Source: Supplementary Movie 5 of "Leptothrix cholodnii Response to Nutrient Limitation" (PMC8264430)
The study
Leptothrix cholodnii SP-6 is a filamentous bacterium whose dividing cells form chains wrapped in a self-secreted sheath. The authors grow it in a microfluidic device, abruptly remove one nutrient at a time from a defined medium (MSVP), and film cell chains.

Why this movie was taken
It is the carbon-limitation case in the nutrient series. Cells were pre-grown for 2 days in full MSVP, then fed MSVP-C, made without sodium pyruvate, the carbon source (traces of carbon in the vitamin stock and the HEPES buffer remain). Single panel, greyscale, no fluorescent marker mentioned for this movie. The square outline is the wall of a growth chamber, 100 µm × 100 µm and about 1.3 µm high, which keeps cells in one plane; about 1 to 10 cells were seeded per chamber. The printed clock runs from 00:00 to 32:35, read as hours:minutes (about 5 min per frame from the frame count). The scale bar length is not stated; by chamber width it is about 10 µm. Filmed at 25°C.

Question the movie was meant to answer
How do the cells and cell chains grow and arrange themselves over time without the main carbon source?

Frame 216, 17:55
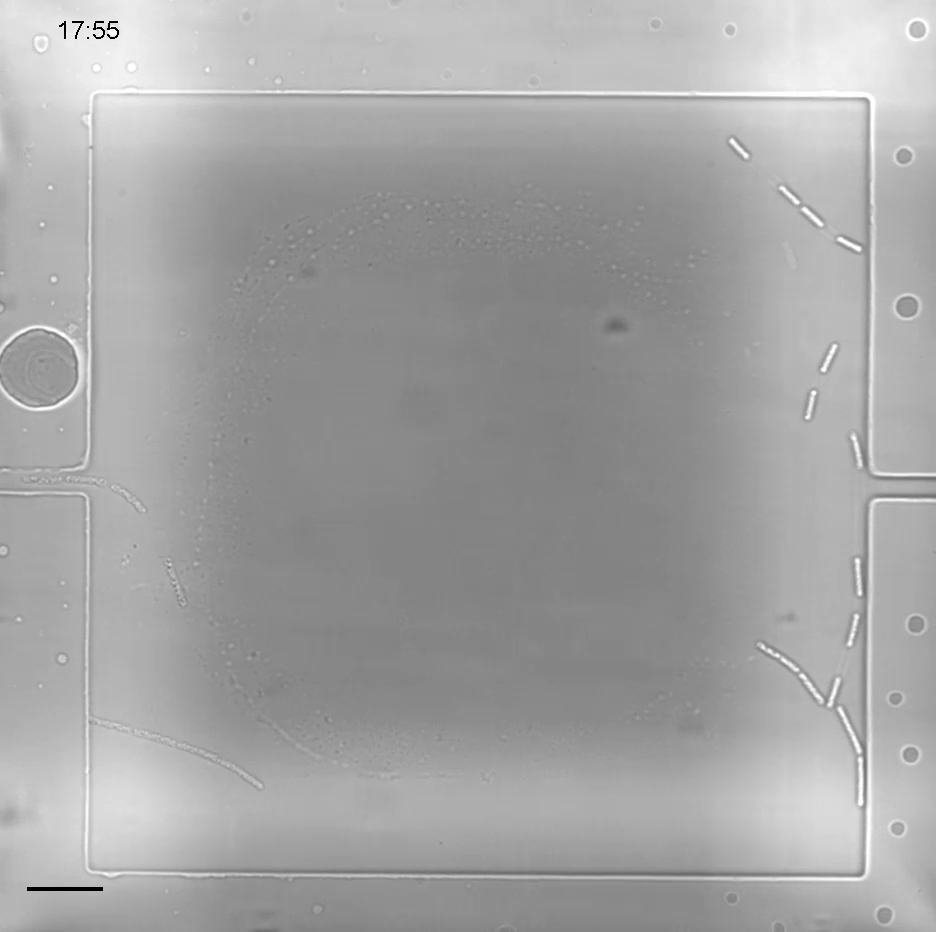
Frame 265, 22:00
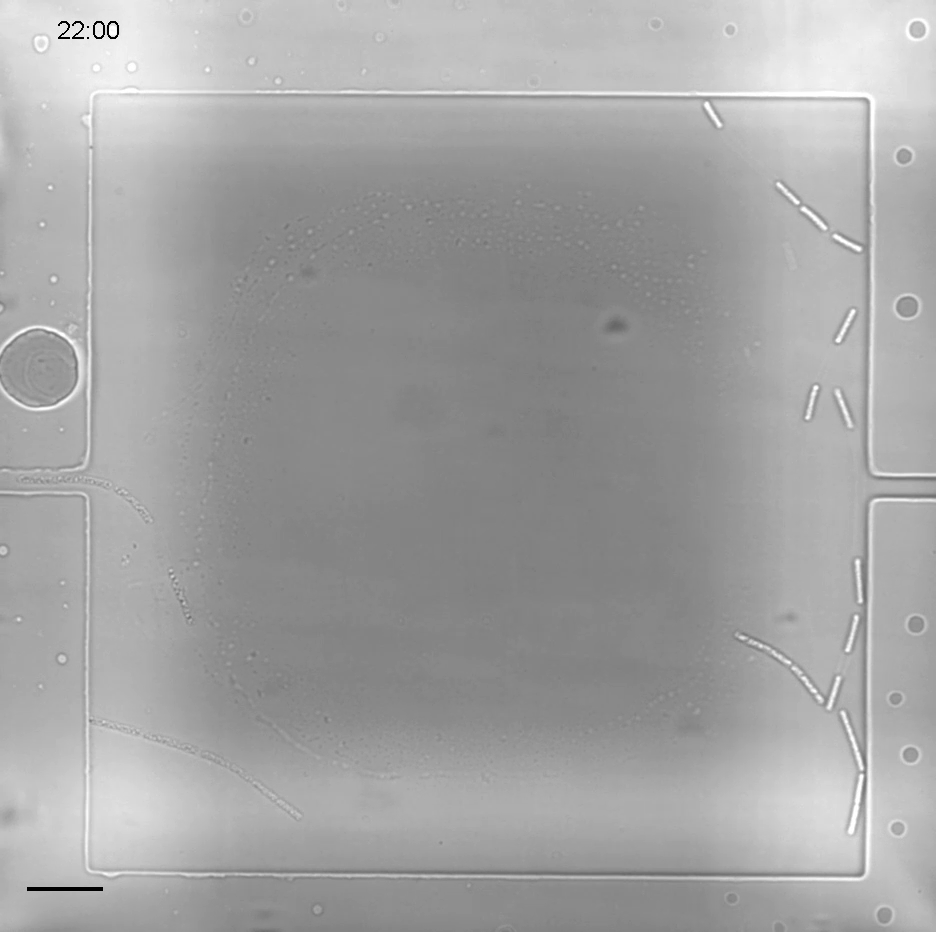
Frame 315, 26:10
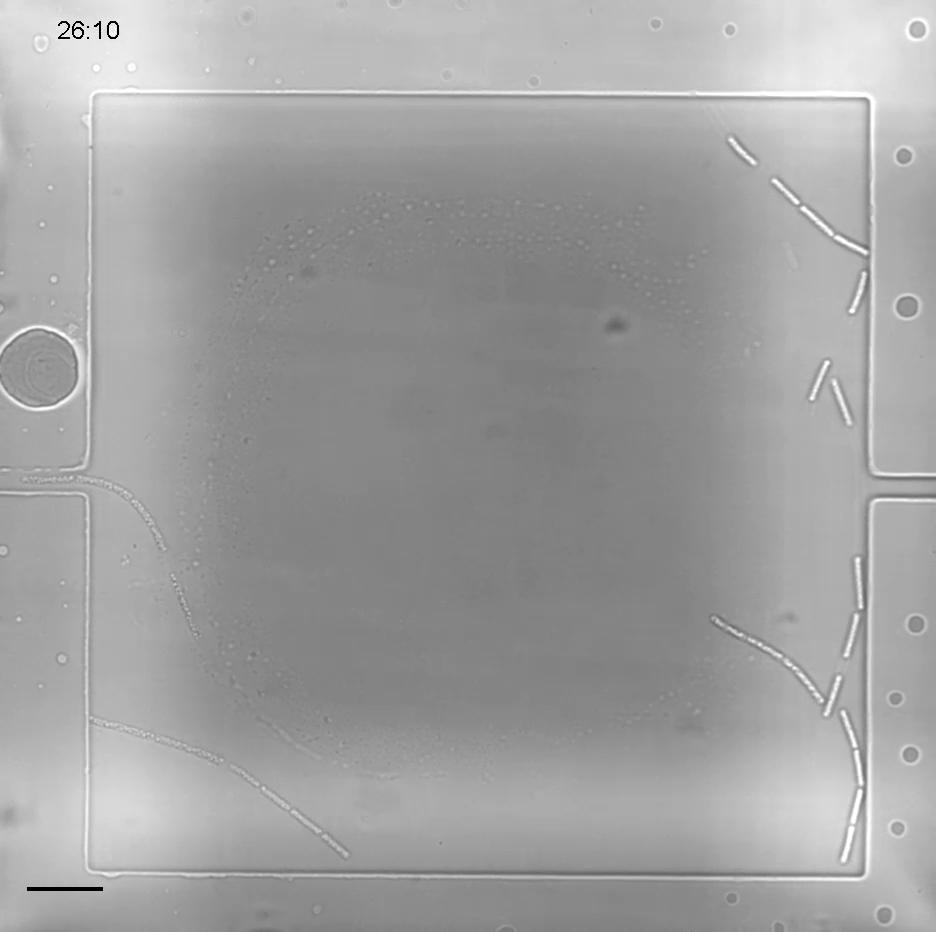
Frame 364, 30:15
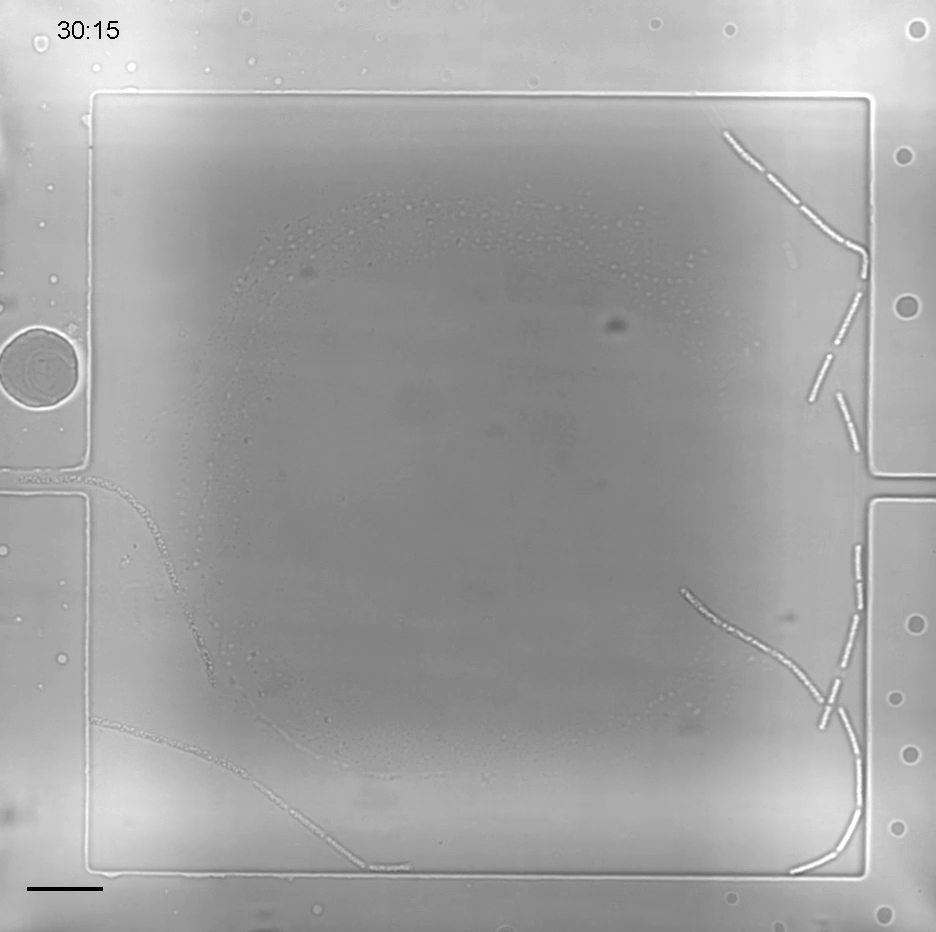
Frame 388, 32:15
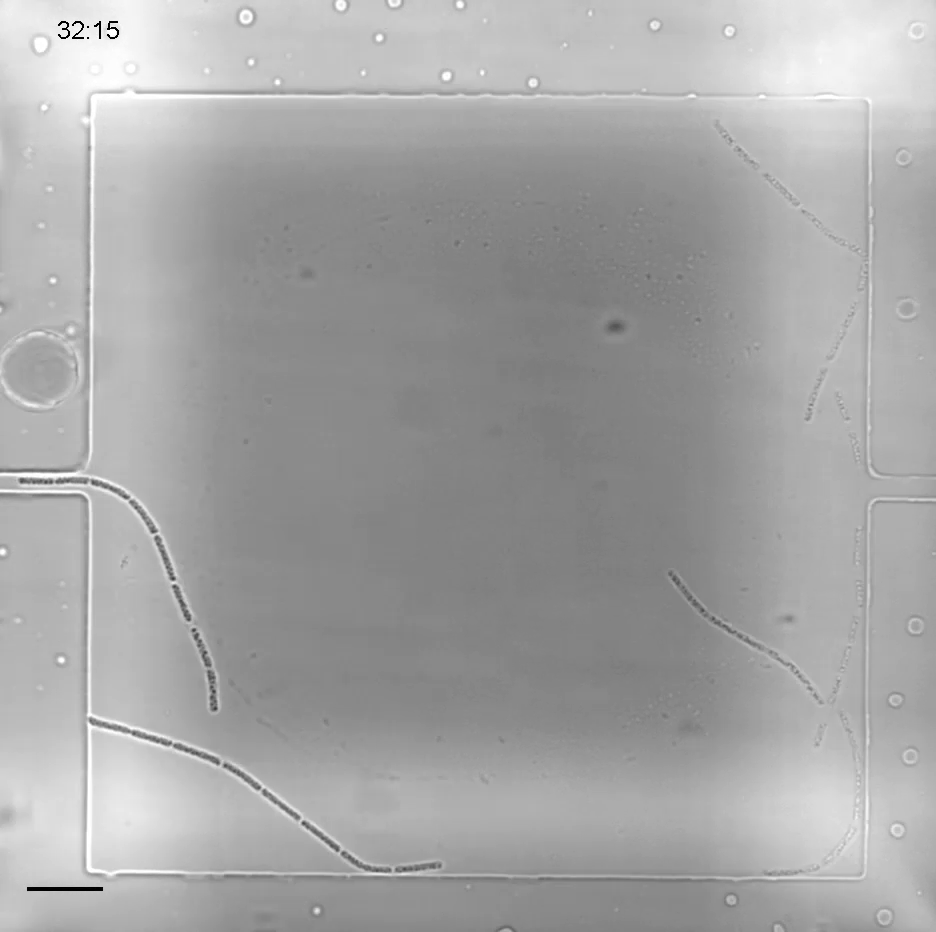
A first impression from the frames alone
A separated end cell reverses and travels back along its own path, leaving an empty pair of lines. Frames: after about 13:00 the cell moves outward at roughly 1 µm per hour until it reaches the top wall near 22:00. From about 22:50 it backs along the same curved path, and the gap falls from about 10 to 3 µm by 26:10. Two faint parallel lines, a cell's width apart, stay where it had lain. Its own elongation is too small to account for the retreat. Knowledge: the sheath is woven from secreted nanofibrils. Inference: the cell slides inside a stationary sheath, and something other than growth pulls or pushes it back. Candidates are a stretched fibril tether, a pressure change or flow. A sheath that lets a cell slide both ways is not explained by the background.

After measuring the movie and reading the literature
Bacterium hits wall, backs up inside its tube
One carbon-starved Leptothrix cell that had crept ahead of its chain reached the chamber wall, stayed about an hour and slid back about 5 micrometres along the same track, leaving an empty tube-like pair of lines; the source paper's Figure 2A already shows this reversal with arrows, and what drives it is untested.

The tests that would decide the cause (tracer beads, fibril label, laser cut, sheath mutant) cannot be run on this movie. What follows separates what is seen from what is inferred.

Leptothrix cholodnii grows as a chain of cells in a secreted sheath. In carbon-poor medium its cells drift apart. The reader saw one end cell reach the top wall and back along its own path, leaving two faint lines.

The event is real, in one cell. Drift is at most 0.1 px. The cell crept outward at 1.0-1.5 µm/h, reached the wall around frame 260 with a 10.3 µm gap behind it, stood still to about frame 268, then returned at up to 2.45 µm/h. The gap was 2.9 µm at frame 315 and 0.8 µm at 360. During frames 265-315 its outer tip withdrew nearly 5 µm while it lengthened by 1.0 µm, so growth is not enough. It retraced its route to 0.03 µm on average. Near the wall, two stable ridges about 1 µm apart appear only after it leaves; farther in they are weak. Reading them as an empty sheath is an inference, backed by the paper's stain of other gaps.

One of five other movies has a similar event: in phosphorus-limited medium a rear cell moved back about 4-5 µm along its empty double line while lengthening about 0.6 µm. The other four were untestable or inconclusive.

The trigger is uncertain. Two of three tracked cells that reached a wall turned back; the third bent along it. Of four cells that reversed or moved late, only two had just touched a wall. Waiting time was under 1 h in one and about 3.5 h in another. In the phosphorus movie the cell that turned back was not the one that collided. I put obstacle-triggered reversal at about 50%. Flow is unlikely for this cell, since neighbours moved in unlike directions, but three other cells shifted nearly together at about 27 h. A delayed tether remains possible.

The paper already shows this. Figure 2A is this chain, with arrows outward to 1350 min, inward at 1450-1750 min and outward at 2000 min. The Methods say tips that hit the wall bend or reverse, citing Kunoh 2020, which I could not open. Supplementary pictures could not be displayed. Cyanobacterial filaments also reverse at track ends and move through a fixed slime tube. What is left as new is small: the retreat exceeds growth, in two events.

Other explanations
1. Stretched fibril tether (about 15%). For: the return is toward the sibling and slows as the gap closes. Against: a simple released spring moves fastest at once, but A waited, sped up from 0.97 to 2.45 µm/h and later went outward again. A tether with delayed detachment is not excluded; the laser-cut test cannot be run here.
2. Flow or pressure (about 8%). Against: in frames 268-290 A moved (+1.8,+2.5) µm while E moved (+1.4,-3.2) and B (-0.1,-0.1). For: at about 27 h E, F and G shift at nearly the same time (plot), E and G both downward (frames 315-340: E -1.1,+2.7; G +0.7,+2.0) but F upward (+0.5,-1.0). A shared disturbance is not excluded for those cells; it is 4-5 h after A's turn. No tracers.
3. Growth only (about 2%). Both ends of A moved the same way; about 5 µm retreat against 1.0 µm elongation.
4. Elastic push off the wall (about 3%). Travel continues long after contact ends.
5. Drift, focus or halo artefact (under 1%). Drift 0.1 px or less; lines absent before arrival, stable afterwards.

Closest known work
PMC8264430 (source; opened) is the nearest: same cell, same reversal, drawn with arrows. Left as new: only the measurement that the retreat exceeds growth and retraces the path, and one similar event in MSVP-P.
Kunoh et al. 2020: not found in PMC, not opened; known only from the source's citation. It may already describe this.
PMC12286601 (opened, passages): cyanobacterial filaments reverse at track ends and move through a fixed slime tube; same geometry, different organism, far faster.
PMC5037351 (opened, passages): OUMS1 cells and ensheathed fragments move by an unknown force; no sliding back in an empty tube in those passages.
PMC3060100 (abstract only): over 90% of L. ochracea sheaths are empty; static.

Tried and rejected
Stage drift; halo or compression as the source of the lines; growth alone. Common flow is disfavoured for A only. Simple spring recoil is disfavoured, delayed tether is not.
Not counted as repeats: closing of the C-D gap (2.53 -> 0.64 µm), where the cells hardly move and growth suffices; the MSVP-P chain ending at (300,610), whose front stays at the wall so growth could move its rear; MSVP-V.
First version narrowed: collision trigger was given about 80%; the counts (2 of 3 wall contacts, 2 of 4 movers) do not support that.

